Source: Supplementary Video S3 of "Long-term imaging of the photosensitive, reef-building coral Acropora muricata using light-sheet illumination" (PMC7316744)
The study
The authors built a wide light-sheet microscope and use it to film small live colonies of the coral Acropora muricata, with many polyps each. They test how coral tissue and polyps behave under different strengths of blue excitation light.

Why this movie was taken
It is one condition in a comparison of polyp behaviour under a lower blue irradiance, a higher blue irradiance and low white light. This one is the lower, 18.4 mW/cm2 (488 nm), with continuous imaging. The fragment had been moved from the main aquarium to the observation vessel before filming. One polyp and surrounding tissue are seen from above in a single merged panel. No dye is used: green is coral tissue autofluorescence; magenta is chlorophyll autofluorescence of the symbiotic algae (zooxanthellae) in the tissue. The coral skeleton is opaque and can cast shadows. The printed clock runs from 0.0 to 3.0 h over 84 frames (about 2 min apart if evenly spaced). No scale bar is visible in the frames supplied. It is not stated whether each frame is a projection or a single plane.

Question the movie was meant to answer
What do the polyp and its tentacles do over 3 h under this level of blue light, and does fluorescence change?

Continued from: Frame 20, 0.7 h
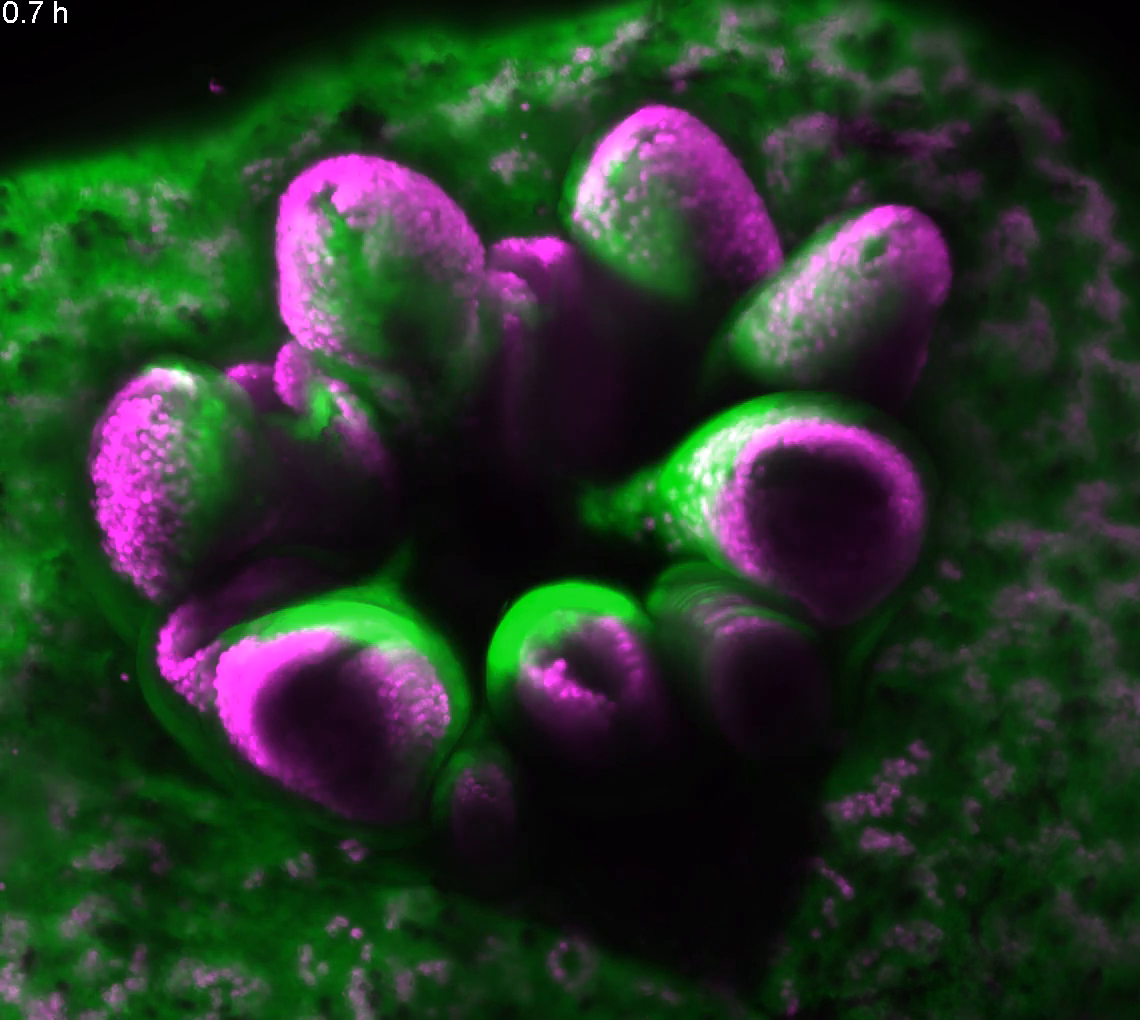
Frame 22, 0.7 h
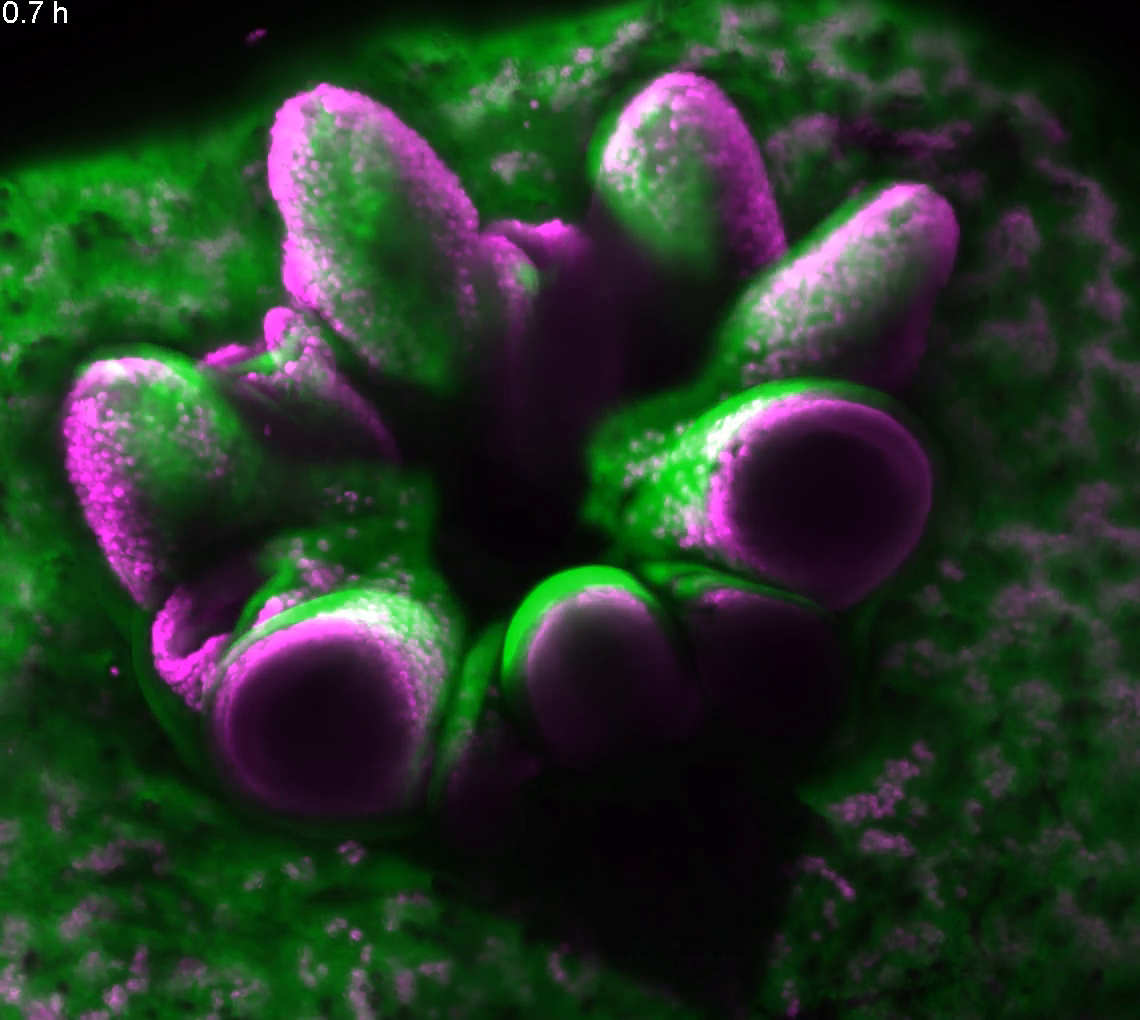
The polyp keeps extending, and the tissue at the tentacle bases now comes into view around the dark mouth region. Over about two frames, a sliver of host-fluorescent tissue on one side of the gap grows into a broad sheet with sparse algae, and the stalk base opposite widens too. This is probably oral disc and lower tentacle wall, uncovered as the crown leans outward or lifted as the gastric cavity fills.

The largest tentacle lengthens and narrows toward its tip, and the algae-poor slit there disappears, supporting a contraction pucker that smooths with re-extension. The dome beside the mouth likewise loses its inner clump of algae and becomes smooth, consistent with an infolded tip filling out. Its neighbour settles into a clear outline, though dim.

Several tentacles now have rounder, more uniform dark faces as they extend, again consistent with tips passing out of depth or light. Coenosarc fluorescence shows no clear change.

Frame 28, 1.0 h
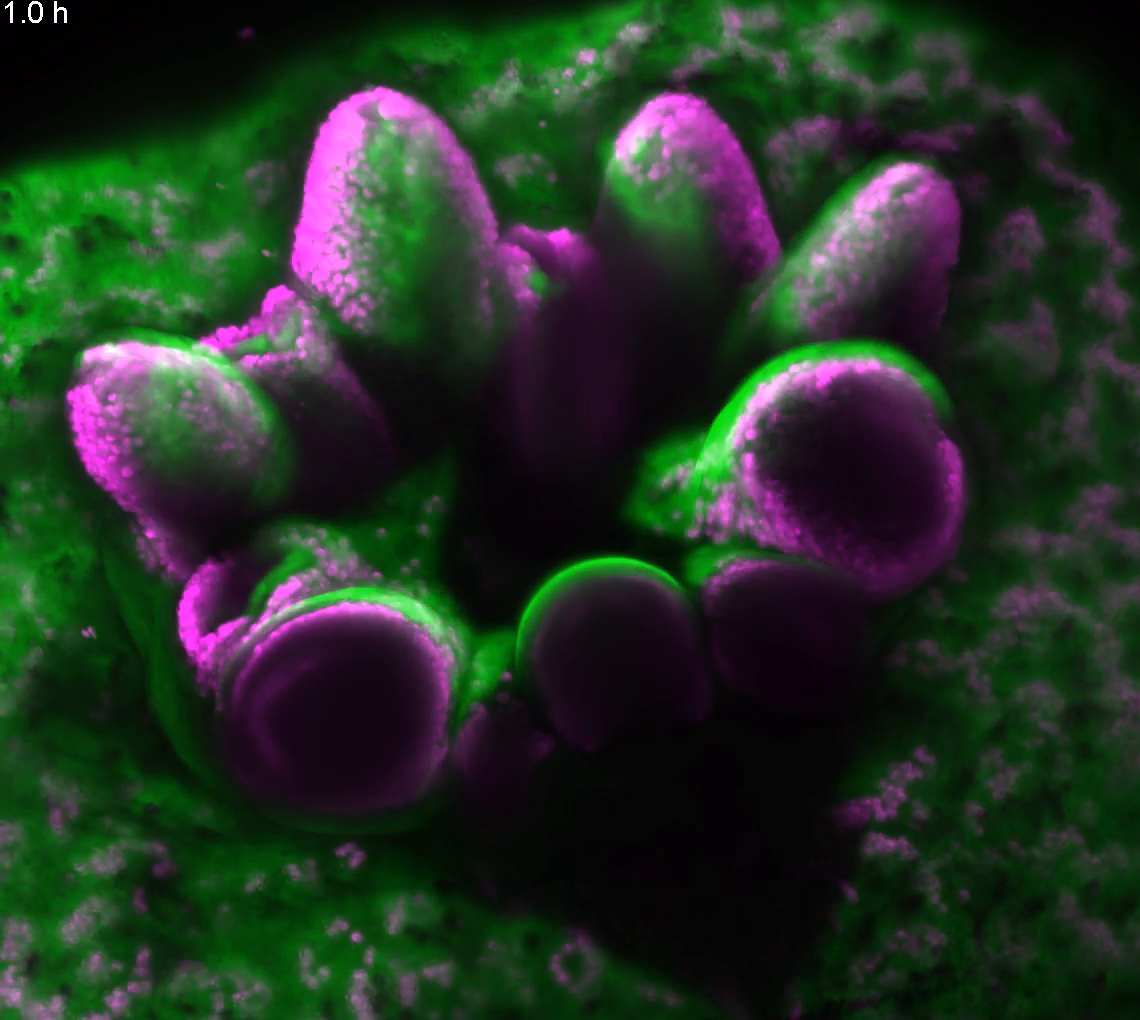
The polyp briefly extends further, then contracts a second time and only partly recovers. At about 0.8 h the tentacles lean out and the tissue around the mouth reaches its widest exposure. Within one or two frames the two tallest tentacles on one side become short and blunt, while the lower walls of two others show repeated outlines from movement during acquisition. This is milder than the 0.6 h contraction. Longitudinal muscle probably pulsed and then relaxed, but two pulses are too few to call a rhythm or blame the light.

The tissue sheet beside the mouth shrinks with the contraction and only partly returns as the tentacles re-lengthen, so its exposure follows posture, probably through gastric-cavity filling or base tilt. By 1.0 h the largest tentacle is shorter and more upright than before, with crowded algal grains along its flank, as expected if its wall is less stretched. Opening has therefore levelled off rather than continued. Coenosarc fluorescence shows no clear loss.

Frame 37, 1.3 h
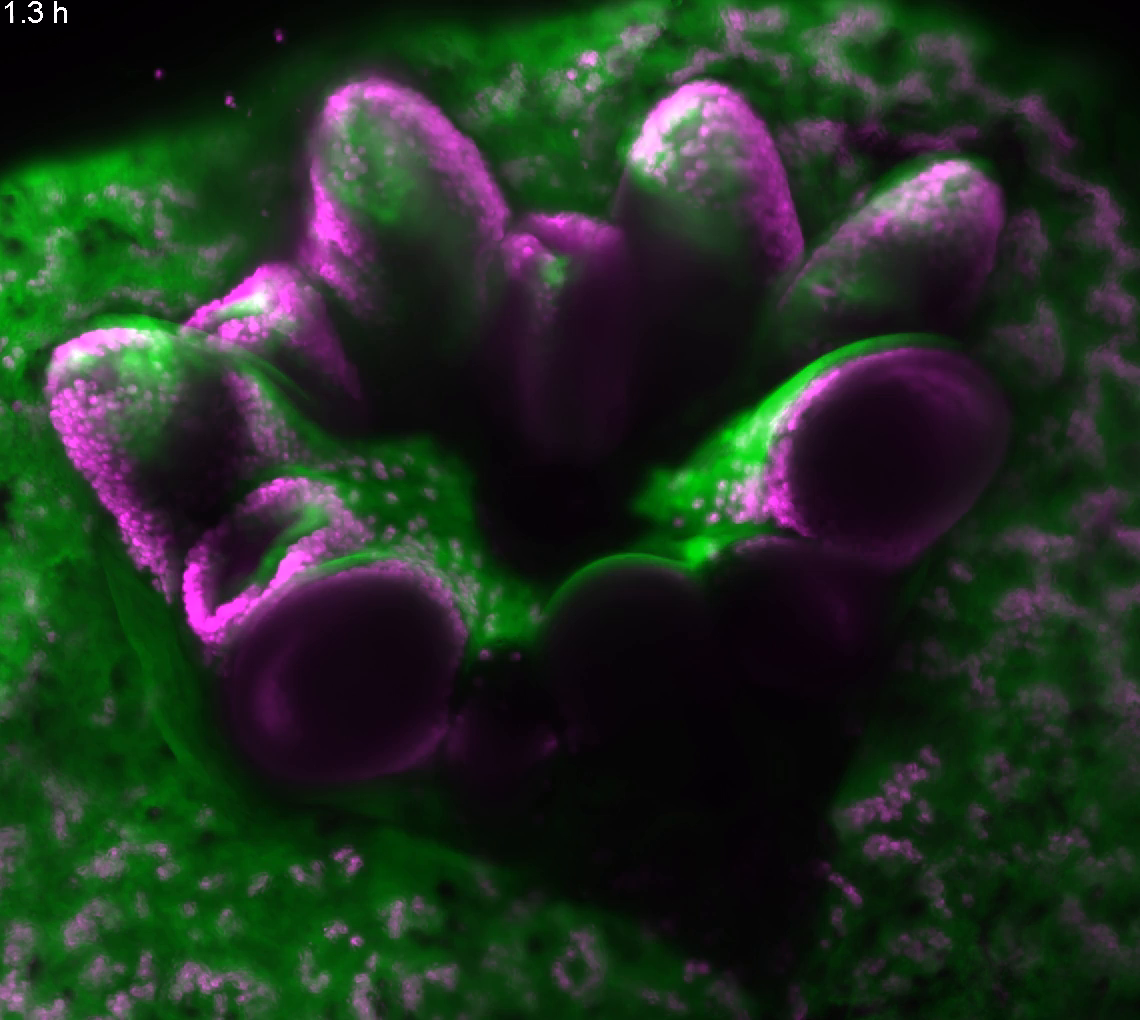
The polyp resumes opening, so the levelling-off at 1.0 h was temporary. Progress is uneven: near 1.1 h, the large round tentacle at one edge briefly narrows and regains a bright algal rim, as if slightly shortened, then broadens and dims again. Most of the outward lean comes after about 1.2 h, when tissue around the mouth region reaches a new maximum.

This tissue now runs continuously into the tentacle bases, supporting its reading as oral disc and lower tentacle wall. Its widely spaced algal grains contrast with the crowded tentacle flanks. Gastric-cavity refilling probably lifts and spreads the disc while relaxed tentacles tilt outward.

The two round tentacles beside the mouth fade progressively, and a dark hollow appears late on another's mouth-facing side. Shading or tissue outside the imaged depth is likely, because lit coenosarc keeps its algal pattern without clear fluorescence loss. A few chlorophyll-bright specks in the water could be free algae, but are too few to suggest bleaching.

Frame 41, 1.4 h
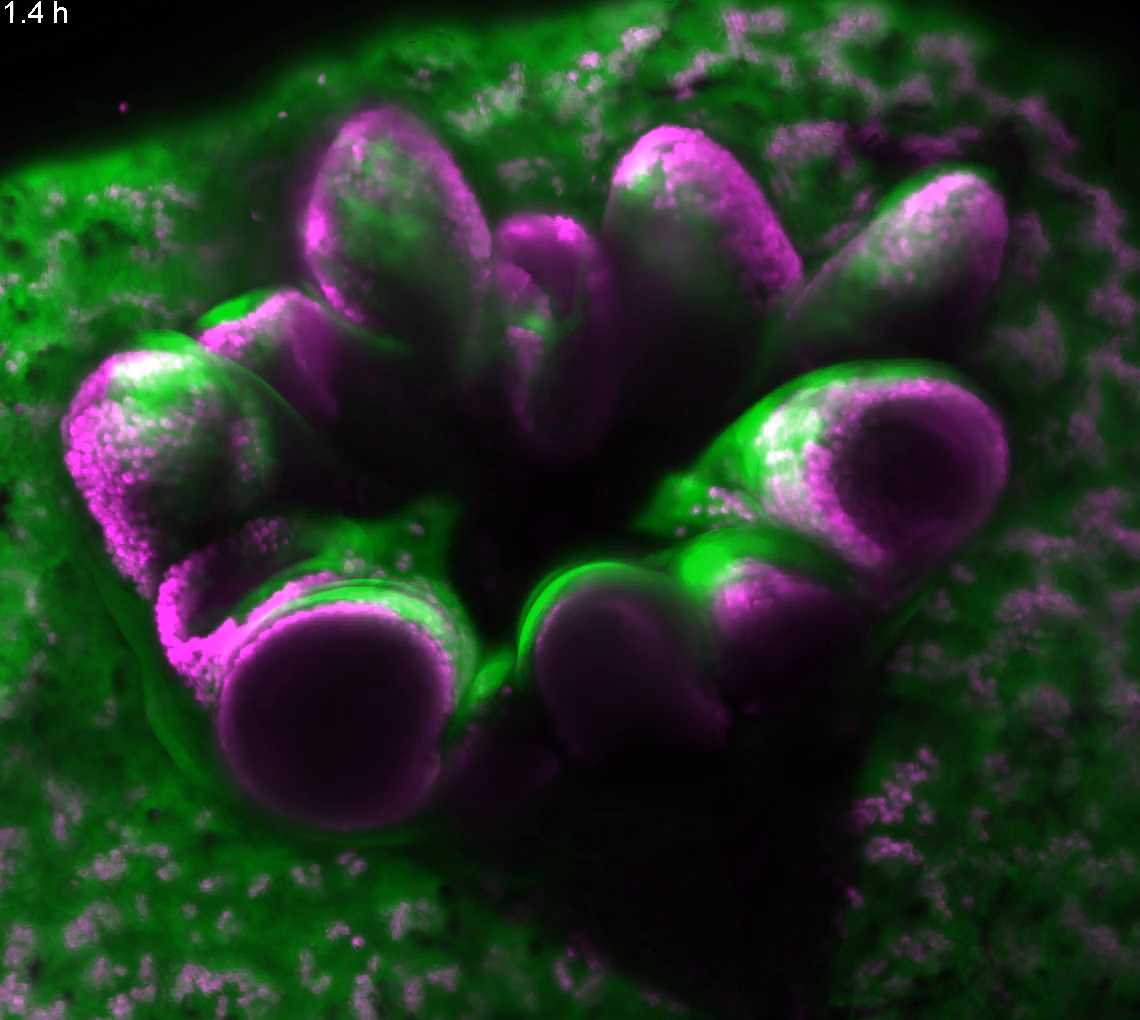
The polyp stops opening and partly contracts for a third time, more gradually than at 0.6 h. The tall tentacles draw back first and become blunter, and the algae-dotted oral disc shrinks from view. Near 1.4 h the tentacles on the opposite side of the mouth change more abruptly. Longitudinal muscle is probably shortening the tentacles unevenly while the disc sinks or folds as fluid shifts, but the crown stays spread, so this is not full closure. The uneven gaps between contractions give no clear rhythm and do not identify light as the trigger.

As one large tentacle's dark face shrinks, algae reappear around it, and the two dim tentacles beside the mouth regain host fluorescence and some chlorophyll signal, again favouring depth or shading over loss. Several tentacles now show their two layers: a host-fluorescent outer band, probably epidermis, thickens outside a line of algal grains in the gastrodermis. A turned or less stretched wall could explain that. Coenosarc fluorescence is unchanged, and the free specks have not accumulated.

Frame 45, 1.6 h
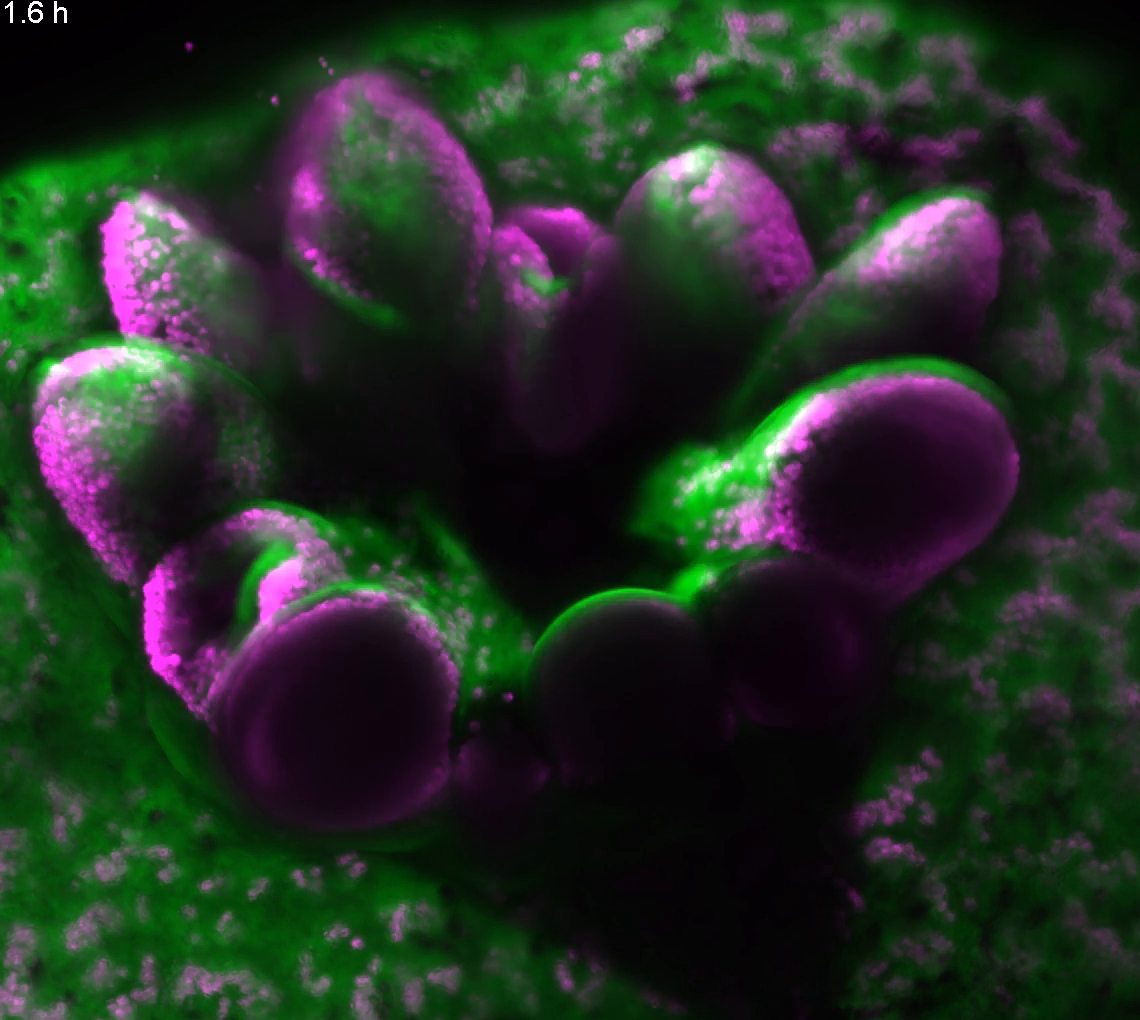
The polyp recovers from its third contraction and mostly opens again, with individual tentacles moving on separate schedules. The clearest case is a small tentacle that had been tucked behind two larger ones: it lies bent across the gap, then swings outward within one or two frames and becomes a lengthened cone. Its relaxing muscle and incoming fluid probably extend it, while unequal muscle tension steers the swing. Its algae now appear as separate grains, consistent with a turned or stretched wall.

The algae-dotted oral disc re-emerges on both sides of the mouth region, again following posture. Yet one tall tentacle becomes blunter, and its neighbour briefly shortens before lengthening again, so local control overlies any polyp-wide contraction.

Beside the largest round tentacle, a folded one opens around its dark hollow. A host-fluorescent band faces that hollow with algae behind it; if the band is epidermis, the hollow is an external fold, not the lumen. The two tentacles beside the mouth dim again, while coenosarc fluorescence holds.

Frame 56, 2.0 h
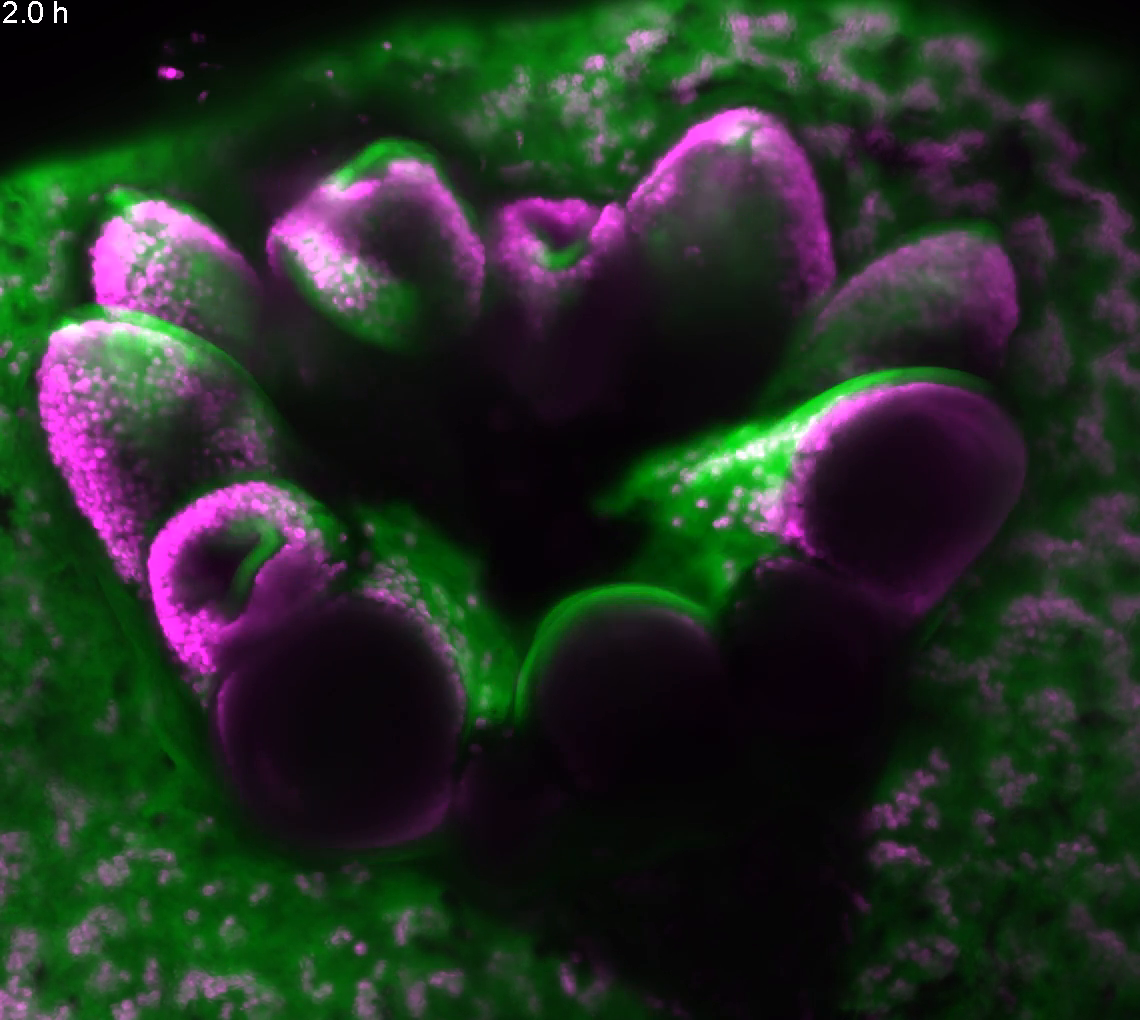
The polyp stays open, but individual tentacles shorten and recover while the rest of the crown holds its spread. Near 1.7 h one tentacle collapses from a long cone to a low dome, then re-extends by about 1.8 h; its neighbour shortens only slightly. Later a small tentacle on the opposite side draws in and recovers, and by 2.0 h the tall one beside it is shorter, with a new dark hollow in its side. Local longitudinal muscle pulses probably cause this, with unequal tension buckling the wall inward.

The oral disc shrinks around 1.7 to 1.8 h, then spreads again by 2.0 h even as that tall tentacle shortens, so disc and tentacle posture are partly independent. The folded tentacle's hollow persists but narrows, and the small central tentacle keeps a similar host-lined notch, consistent with infolded epidermis.

Chlorophyll-bright specks cluster in the water by 1.9 h, possibly expelled or drifting algae, but their source is not visible. Coenosarc fluorescence shows no clear loss.

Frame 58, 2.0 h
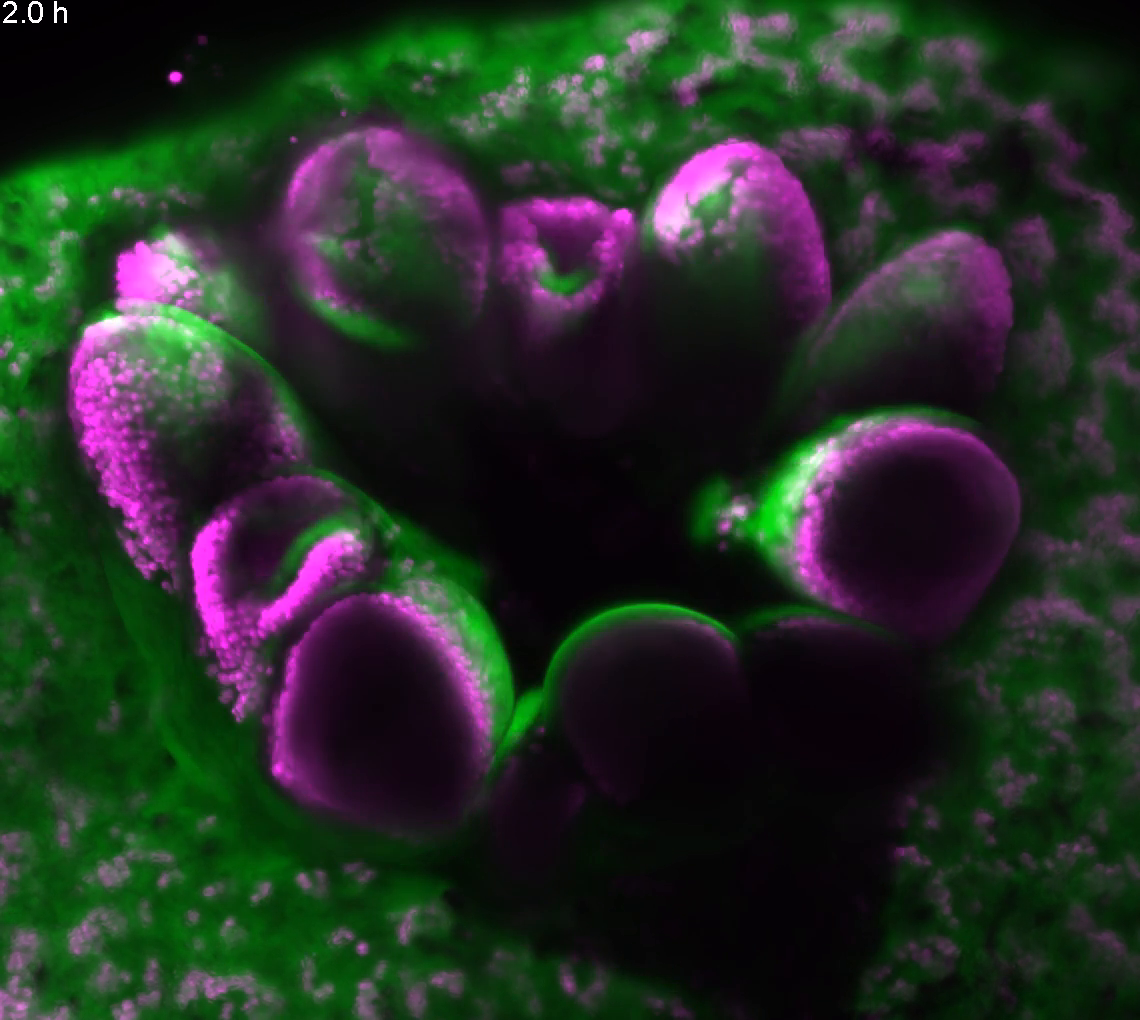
The polyp draws its crown inward in a fourth partial contraction, mild and spread over two successive frames. On one flank the tentacles shift together toward the mouth, uncovering tissue outside their bases while coenosarc algal clusters stay in place. The oral disc's algae-dotted sheet shrinks to a small patch on the opposite side, so the disc has probably sunk or folded as fluid shifted and muscle in the column or disc tightened.

Tentacles again respond unequally. A small tentacle shortens to a bright knob behind its neighbour, and a tall one draws back, showing crowded algae around a host-fluorescent slit at its tip, as in earlier contractions. Meanwhile, the tentacle with the new side hollow rounds out within one frame, consistent with the buckled wall being pushed out by fluid or turning from view. The folded tentacle's hollow, recently narrowing, widens again behind its host-lined fold. Coenosarc fluorescence shows no clear loss.

